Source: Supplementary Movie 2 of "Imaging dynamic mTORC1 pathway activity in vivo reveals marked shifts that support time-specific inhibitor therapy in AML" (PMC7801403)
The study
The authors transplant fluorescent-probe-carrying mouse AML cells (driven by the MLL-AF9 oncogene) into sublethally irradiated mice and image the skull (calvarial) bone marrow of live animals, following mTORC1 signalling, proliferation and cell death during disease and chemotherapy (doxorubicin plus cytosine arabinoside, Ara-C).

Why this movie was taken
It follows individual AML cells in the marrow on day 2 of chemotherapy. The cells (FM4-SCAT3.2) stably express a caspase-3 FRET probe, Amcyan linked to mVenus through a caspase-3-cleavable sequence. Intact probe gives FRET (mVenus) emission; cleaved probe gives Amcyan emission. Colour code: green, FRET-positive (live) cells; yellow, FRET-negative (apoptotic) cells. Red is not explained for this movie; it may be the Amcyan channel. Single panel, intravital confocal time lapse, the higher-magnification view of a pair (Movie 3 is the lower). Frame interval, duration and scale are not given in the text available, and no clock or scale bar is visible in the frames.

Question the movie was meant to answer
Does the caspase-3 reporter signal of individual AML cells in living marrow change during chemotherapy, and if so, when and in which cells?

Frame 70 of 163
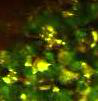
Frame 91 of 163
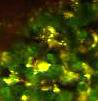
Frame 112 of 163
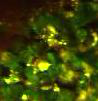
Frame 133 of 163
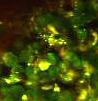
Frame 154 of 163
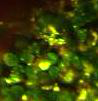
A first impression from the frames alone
A FRET-negative state spreads over a live-looking cell, holds, then partly reverts. Seen: the cell is rounded and FRET-positive to about frame 61. Mixed signal then enters at the edge touched by a FRET-negative strand, covers most of the cell by about 75-79, holds to about 112, and shrinks to a strip while FRET-positive signal returns beside it. Established: cut probe cannot be rejoined, and a soluble probe should convert almost evenly. Inference: a FRET-negative neighbour or phagocyte process slid over the cell and withdrew, or another live cell replaced it in view. A less ordinary option is local, sublethal caspase-3 activity diluted by intact or newly made probe, but no other feature requires it. A single-plane count at frame 79 would score this cell as dying.

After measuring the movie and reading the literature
Paper's example dying cell partly regains live signal
In one leukemia cell, the one the paper shows as dying under chemotherapy, the colour changes strongly on one side and hardly on the other, and its place in the image partly regains the live colour after the published trace stops; whether this is death of the cell or overlap with a neighbour cannot be told from this movie.

This rests on one cell, and the tests that would decide the cause (z-stack, raw channels, membrane or macrophage label, uncleavable probe) are not possible with these files.

The cell is not a bystander. It is the arrowed cell of Supplementary Fig. 5d, the one in vivo cell whose apoptosis trace that figure plots. The companion movie shows the same field with a clock, about one minute per frame, so the published trace ends at 100 min while the movie runs to about 160.

Seen: over the whole cell area the red/green display ratio rises from 0.58 at frame 60 to 0.91 at frame 79, holds near 0.9, then falls to 0.75 by frame 160, about half of the rise. Neighbouring cells do not shift the same way, so a whole-field focus change is unlikely. Late behaviour depends on where the region is placed.

The first description needs correcting. There is a small early step at the side touched by a FRET-negative strand, but most of the cell then changes almost together, at frames 64-67. What varies is the size of the change, from full on the left to slight on the right. The area is never wholly FRET-negative.

Untested: why. Two explanations are nearly level. A FRET-negative neighbour moving into the thin optical plane (about 45%) would explain the touched side, the gradient, the later red bridge, the absence of evident blebs and the return of green in the centre. True apoptosis with condensation beside a live neighbour (about 42%) would better explain the near-synchronous change and the fall of green as red rises; the rise in summed red also speaks against simple sliding. In culture, 5 of 5 converting cells changed throughout before blebbing and 0 of 5 reversed while tracked, though for limited times. Free FRET sensors are reported to respond globally. Local, reversible caspase activity is therefore unlikely, about 3-4%.

The passages, legend and movie descriptions read do not mention the strand, the gradient or the later partial return. This does not overturn the paper's finding that chemotherapy kills AML cells, which also rests on flow cytometry, culture and ratios from many cavities. It means only that this one example does not by itself establish conversion of a single cell. Ambiguity from overlap in a single plane is a familiar kind of problem.

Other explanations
1. True apoptosis with condensation to the left, a live neighbour showing on the right and later filling the space (about 42%). For: near-synchronous change at frames 64-67, anticorrelated red and green, completion in about 10-12 min, R/G reaching that of resident yellow cells (about 0.9), left edge retracting. Against: graded amplitude, early touched side, no blebs seen, green back to starting level in the centre. Engulfment by the strand-bearing cell fits either reading.

2. Local sublethal caspase-3 activity with dilution by intact or new probe (about 4%). Against: untethered caspase FRET sensors showed no local differences (PMC4883394); 5 of 5 cultured converters changed over the whole cell by eye and 0 of 5 reversed while tracked. In its favour: nothing measured strictly excludes it.

3. Local z-motion or refocus alone, without a neighbour entering, and other causes (about 6%). A sudden whole-field refocus is argued against by steady neighbours.

4. Chroma blur and compression (about 3%): they soften boundaries, and part of the gradient could be blur, but they cannot make a change of this size in one cell.

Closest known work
Nearest: PMC7801403 (source, opened). Same cell, reported as apoptosis to 100 min. Left as new: the uneven change within the cell area and the partial return after 100 min, in one cell, cause untested.

PMC4883394 (opened, passages): tethered against free caspase FRET sensors in cultured neuroblastoma cells; free sensors give a global 'all-or-nothing' response. Same principle; other cells and cleavage site.

PMC3654962 (opened, passages): intravital caspase-3 FRET of tumour cells under docetaxel, membrane-targeted. Same kind of measurement; nothing on reversal or overlap in the passages read.

PMC1779781 (opened, passages): caspase-3 FRET in mouse skin, with an autofluorescence image recorded, a control not described for this movie.

PMC7681101 (opened, passages): intravital caspase-3 FRET in tumour cells attacked by T cells; no sensor reversal in the passages read.

PMC7612538 (opened, passages): live caspase and engulfment reporter in fly macrophages.

PMC8884913 (opened, passages): marrow macrophages take up AML apoptotic bodies, so a phagocyte neighbour is plausible.

PMC9942801 (opened, passages): HeLa cells can survive direct caspase activation.

PMC4355673 (abstract only): CaspaseTracker, anastasis in flies.

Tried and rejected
Whole-field refocus: argued against by neighbours. Transfer of a fixed amount of red from strand to cell: not supported, the sum rises about 29%. A steady front: rejected, x=59-71 near-synchronous.

Against or weak for my reading: half-to-half asymmetry in vivo was 1.56-1.67 around the event but already 1.3-1.56 at frames 40-60, from edge contamination; in culture mid-conversion medians were 1.44 (maximum 1.85), 1.17 (1 frame), 1.03 and 1.19 in the 4 cells measurable, so it separates the two poorly. Absolute R/G and green loss against Movie 1: different microscope and display, indicative only. Late behaviour depends on the ROI: a 1.5-px spot ends with red about 140 and green about 170, both above start, with R/G staying near 0.84; a raw-frame 4-px disc has both falling. Green at x=68-72 does not fully return (129, 111, 99 at frame 140 against 137, 131, 110 at frame 60). Yellow pixels outnumbered green at the start (14,740 against 8,029), but whether they are dead cells, phagocytes or autofluorescence is untested. Looser scans give a few patches of 40-118 px for other changes; only the patches at (195,164) and (379,139) were inspected besides this cell, and neither was a clear round cell.

